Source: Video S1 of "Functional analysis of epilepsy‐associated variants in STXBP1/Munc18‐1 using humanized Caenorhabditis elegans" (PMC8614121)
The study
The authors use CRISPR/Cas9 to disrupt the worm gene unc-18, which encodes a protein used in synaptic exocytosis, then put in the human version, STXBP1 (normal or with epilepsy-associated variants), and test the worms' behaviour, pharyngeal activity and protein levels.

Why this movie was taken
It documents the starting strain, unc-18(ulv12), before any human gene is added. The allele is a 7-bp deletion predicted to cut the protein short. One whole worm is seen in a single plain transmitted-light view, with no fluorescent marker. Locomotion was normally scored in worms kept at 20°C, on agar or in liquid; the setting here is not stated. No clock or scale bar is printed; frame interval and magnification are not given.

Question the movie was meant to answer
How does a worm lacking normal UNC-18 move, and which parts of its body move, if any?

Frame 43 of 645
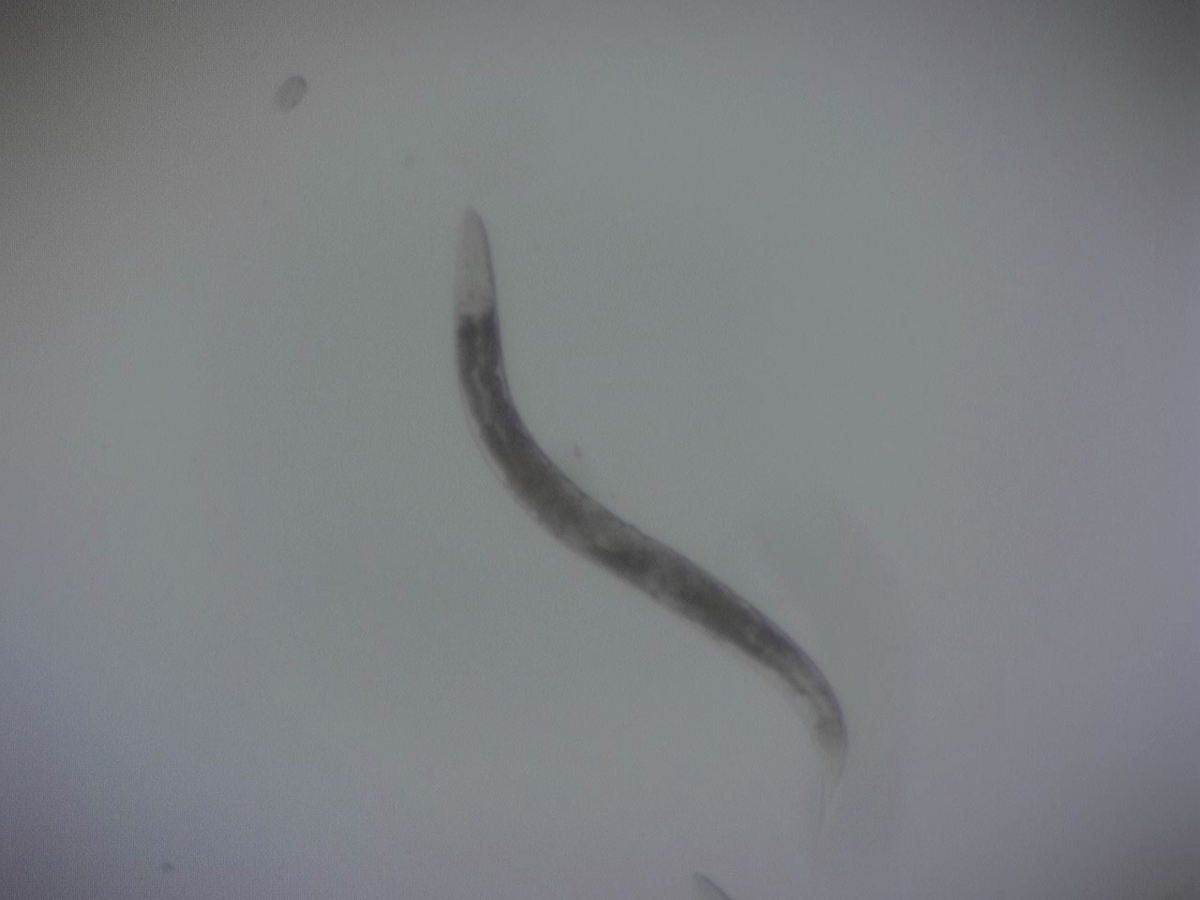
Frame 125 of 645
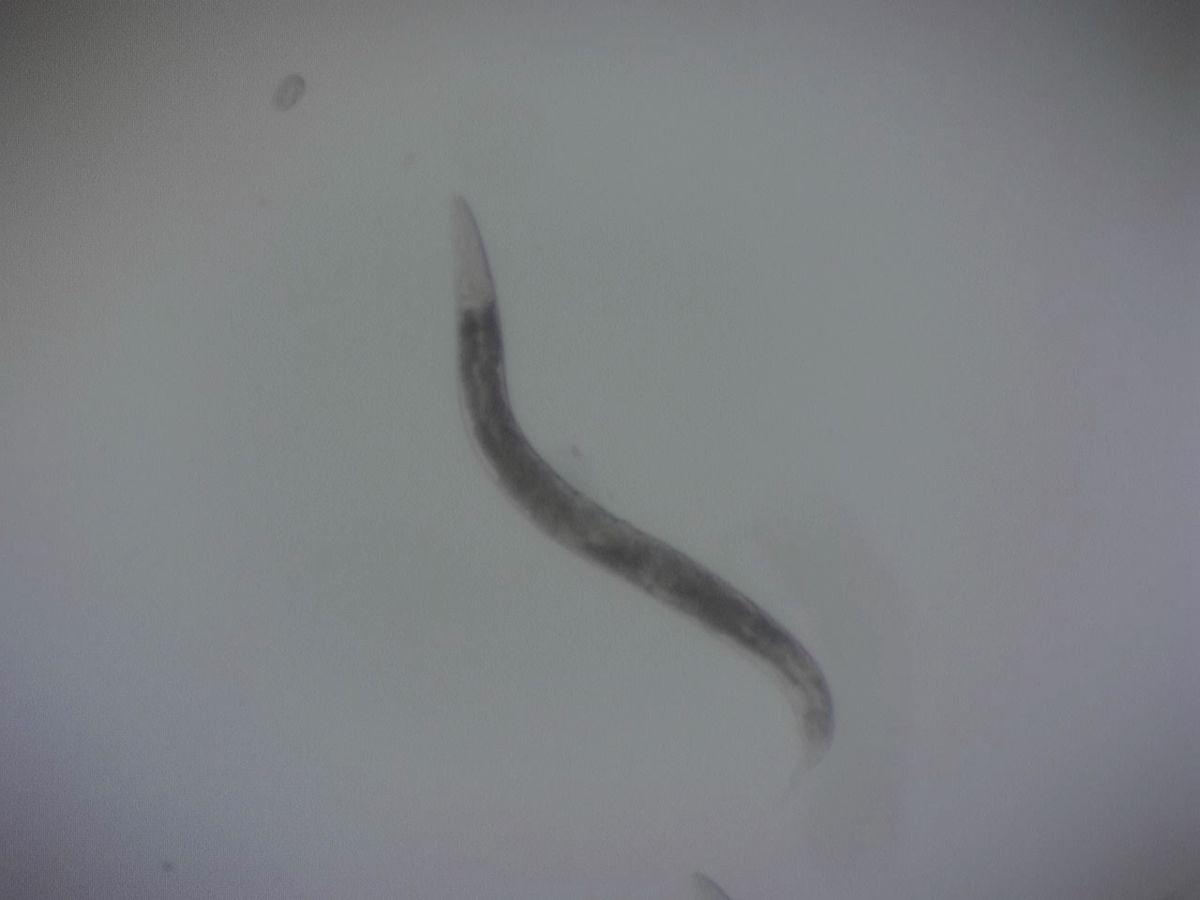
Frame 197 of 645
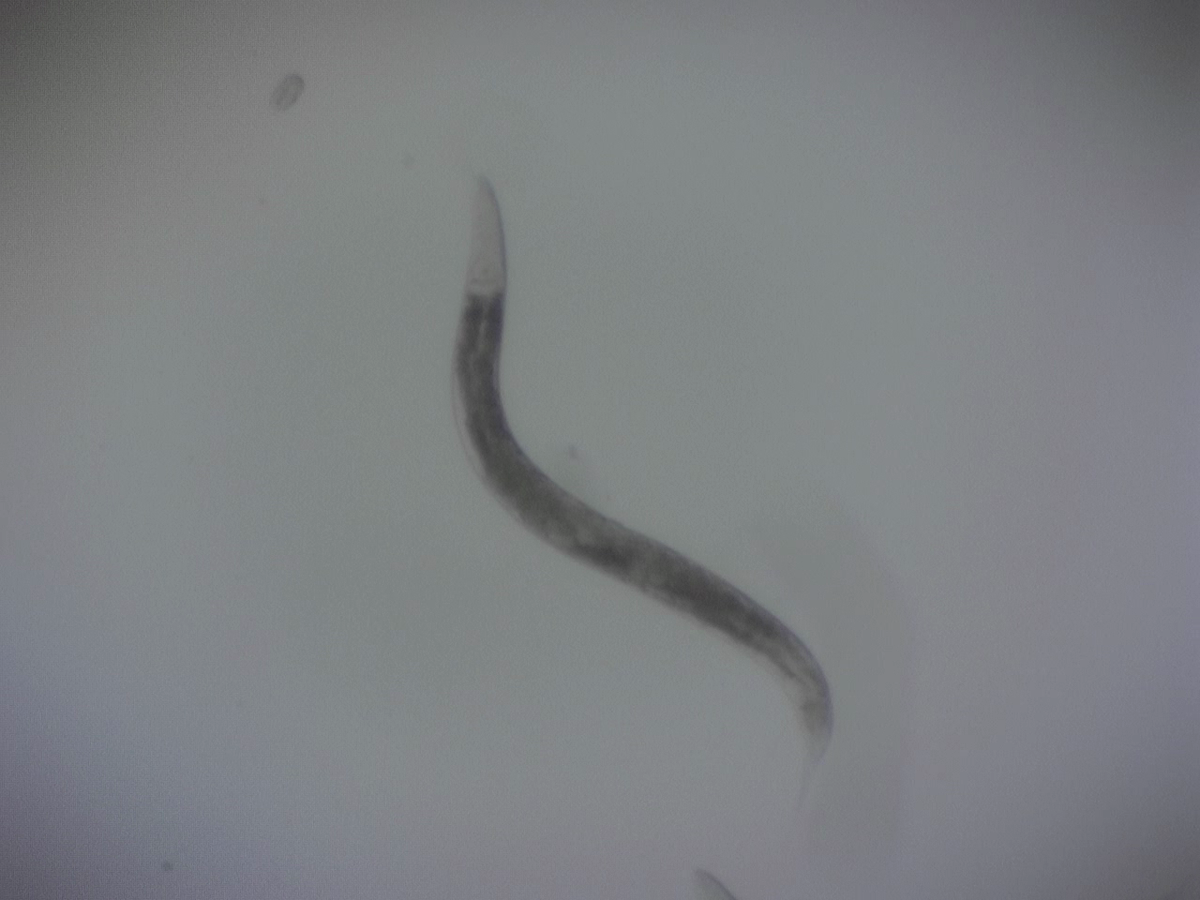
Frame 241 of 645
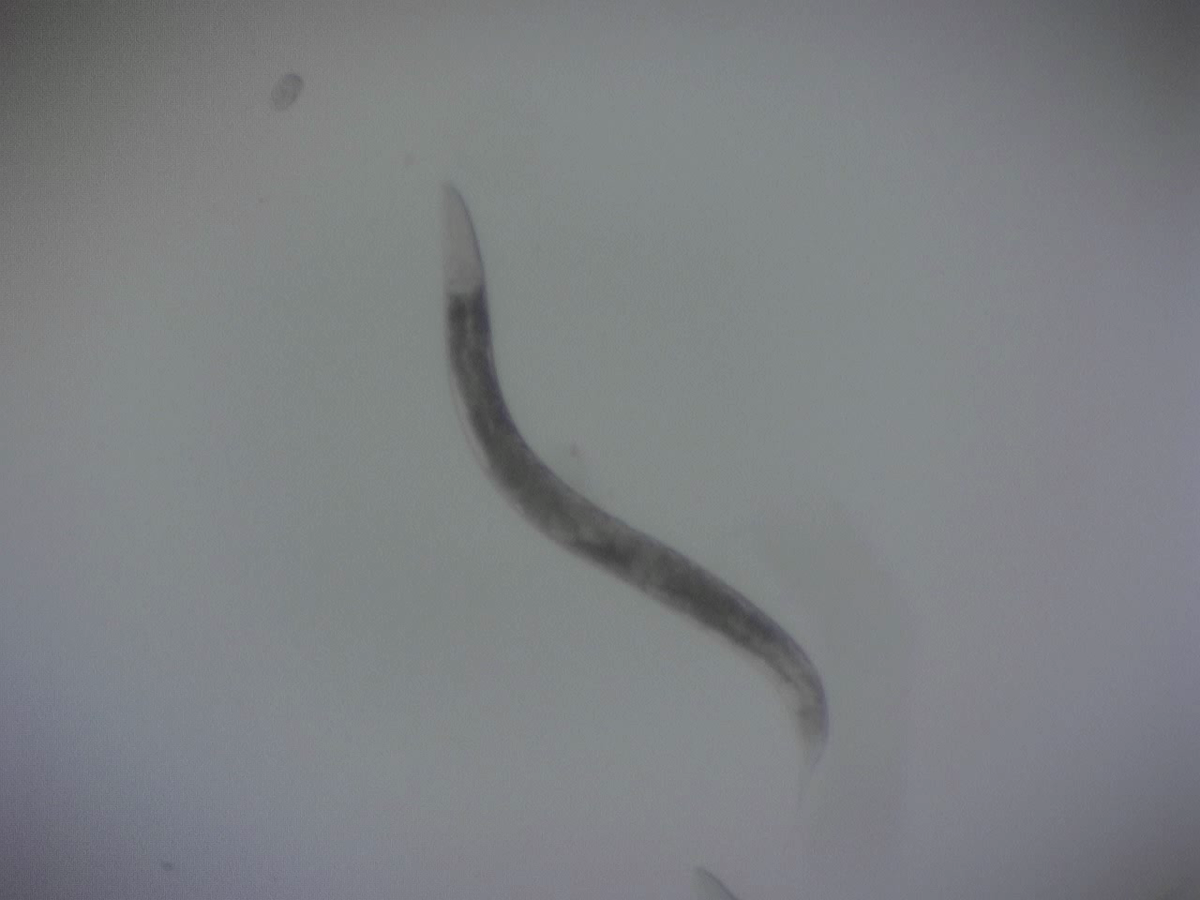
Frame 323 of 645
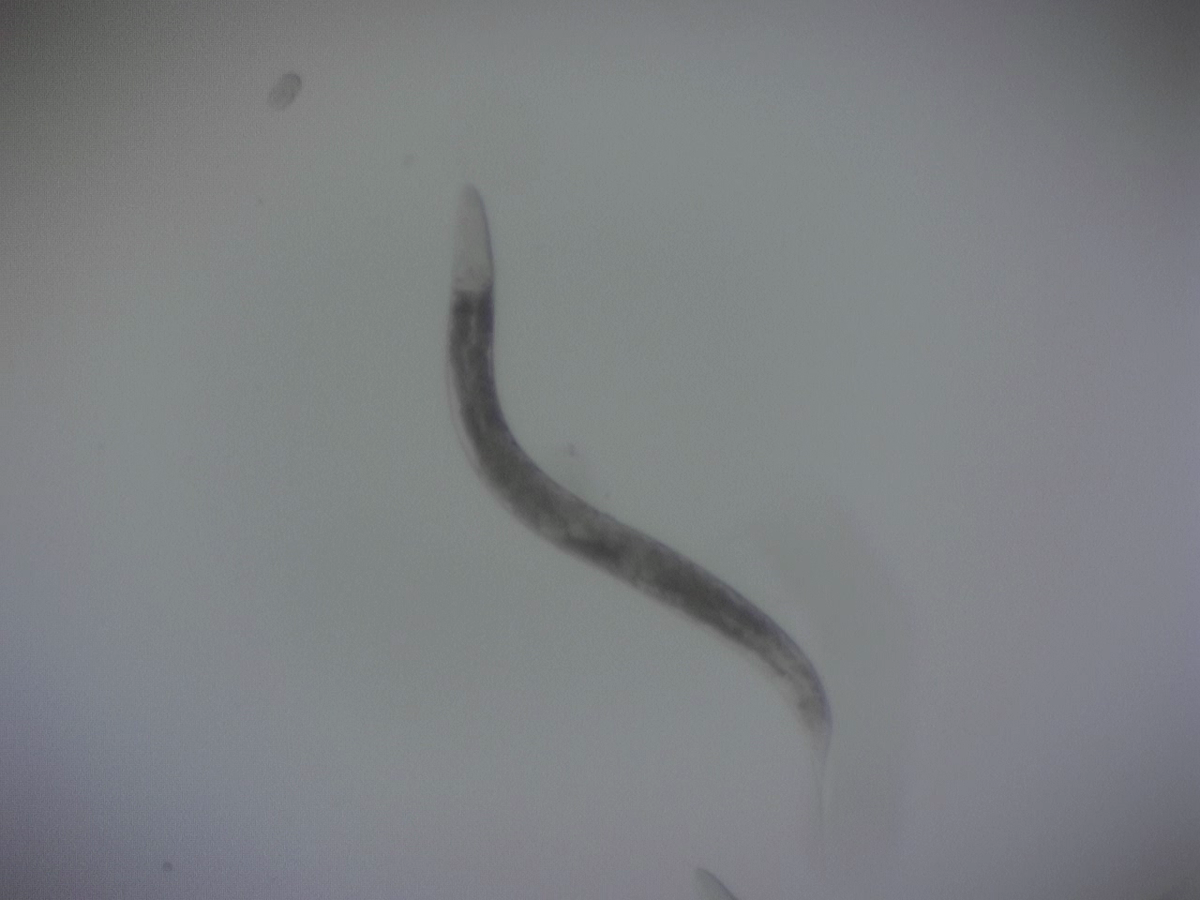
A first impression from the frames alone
A regular head-shortening rhythm runs above an almost still trunk. Frames: the notes count more than forty shortenings at roughly ten to twelve frame intervals, and the sheets show clearly different head lengths (short at 43, long at 350) while the midbody keeps its place. The front of the intestine moves back too, which favours real shortening over tilt. Established: crawling needs alternating contraction on opposite sides, and loss of UNC-18 strongly reduces evoked release. Inference: a regular contraction on both sides at once is not what a simple loss of release predicts. It needs a pacemaker, such as a nerve-ring circuit, weakened inhibition in the head or a convulsant. The background mentions nothing of this for the untreated starting strain.

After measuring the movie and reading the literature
Head rhythm is probably the paper's drug seizure
The worm's head really does shorten about every 10-12 frames (39-49 times in 645 frames) above a nearly still trunk, but the clip is probably one of the paper's own convulsant-treated worms and not the untreated unc-18 mutant, so the rhythm is most likely the head-bobbing seizure the authors already describe and count.

First the limits. What strain and drug this worm had cannot be tested: the file has no label, the frame rate is not given, and one of the seven videos (s004) was not opened. The identity below is inferred.

The movement itself is seen. In this one worm the nose is pulled back and released about every 10-12 frames, 39-49 times depending on method, until about frame 575. The head shortens by up to about 14%, thickens as it shortens (r up to 0.91), the front of the intestine follows (r = 0.92), and the nose does not swing sideways in step (r = 0.03). The pull fades along the body, from 30% of nose motion at the gut front to 5% in the anterior trunk and close to nothing further back. The rhythm is only moderately regular. Shortening with thickening and no bend suggests muscle on both sides contracting together; muscle activity was not recorded.

The surprise depended on the worm being an untreated unc-18 mutant, and that is probably wrong. The paper has four locomotion videos (S1-S4) and three in the convulsant pentylenetetrazol (S5-S7). The six files I saw split into two recording styles: this one, s002 and s003 against s005, s006 and s008. In the second set s006 shows one coiled, almost motionless worm, as expected for the paralysed mutant of S1. In the first set the same tracker finds 41 dips in 645 frames here, 3 in 990 usable frames in s002, and 21 in 258 frames in s003. That matches the order unc-49, wild-type rescue, P335L. The same laboratory defines its seizure as extension and retraction of the pharyngeal region along the body axis, with a paralysed rear in unc-49.

One result goes against a precise assignment: s003 bobs at least as fast as this worm, so rate cannot tell unc-49 from P335L. The still rear and the file order favour unc-49, but weakly. At an assumed 15 frames per second this worm makes about 31-38 bobs per 30 s, against about 33 plotted for unc-49. I put a convulsant film at about 92% and unc-49 at about 78%.

The first reader was right that simple loss of release does not predict the rhythm and that a convulsant or weakened inhibition could. Neither cause was tested here. Even a pentylenetetrazol-treated unc-18 null is already reported to have head seizures. The finding is real, ordinary and already plotted in the source paper; its use is to flag a probable mismatched video label.

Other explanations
(a) Untreated unc-18(ulv12), as briefed: about 5%. For: first in file order, and s004 could in principle be something unexpected. Against: recording set, s006 fits S1 better, text calls ulv12 virtually paralysed, near-zero body bends and thrashes. (b) PTZ-treated P335L (S7): about 13%. For: bob rate in main is compatible with it, since s003 bobs as fast. Against: main has the paralysed posterior described for unc-49, while P335L has normal locomotion, and file order; neither is decisive. (c) Tilt or focus: very unlikely, because the head widens as it shortens and the gut front retracts with decay along the body. (d) Stage movement: very unlikely, the trunk does not follow. (e) Compression: its period is 30 frames. (f) Pharyngeal pumping: unlikely, the whole head outline and gut front move; the null's pumping is sparse and irregular (Figure 3; 0.21 Hz). (g) Defecation cycle: established knowledge puts it near 45-50 s and posterior first; does not fit.

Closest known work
Nearest: PMC8614121, the source (passages opened): reports and plots PTZ head-bobbing, probably this very clip. PMC6200019 (opened): same group's assay; same axial head-bob with paralysed posterior in unc-49 plus PTZ; nothing in the movement differs. PMC11074783 (opened): PTZ causes rapid head seizures in unc-18(e81) null worms, removed by unc-18 rescue; differs in allele and in agar-plate exposure. PMC11296113 (opened): unc-49 deletion, same convulsion assay. Williams et al. 2004 known only as cited there. Left as new: nothing, unless the clip really is an untreated unc-18 worm.

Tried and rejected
My earlier argument that the bob rate excludes P335L is withdrawn: s003 bobs as fast. Phase correlation missed the obvious gut-front displacement; replaced by template matching, whose long-range drift is unreliable. Debris drift checks failed and are not used. First tracker gave no output. Head-length traces of s003 in checks had tracking failures; a check replaces them (no frames flagged by its quality filter). In s002, 108 of 1098 frames were excluded by a check when the body was strongly curved; an independent measure over the straight stretch, frames 151-669, found 0 events >=6 px. A check cropped empty field.

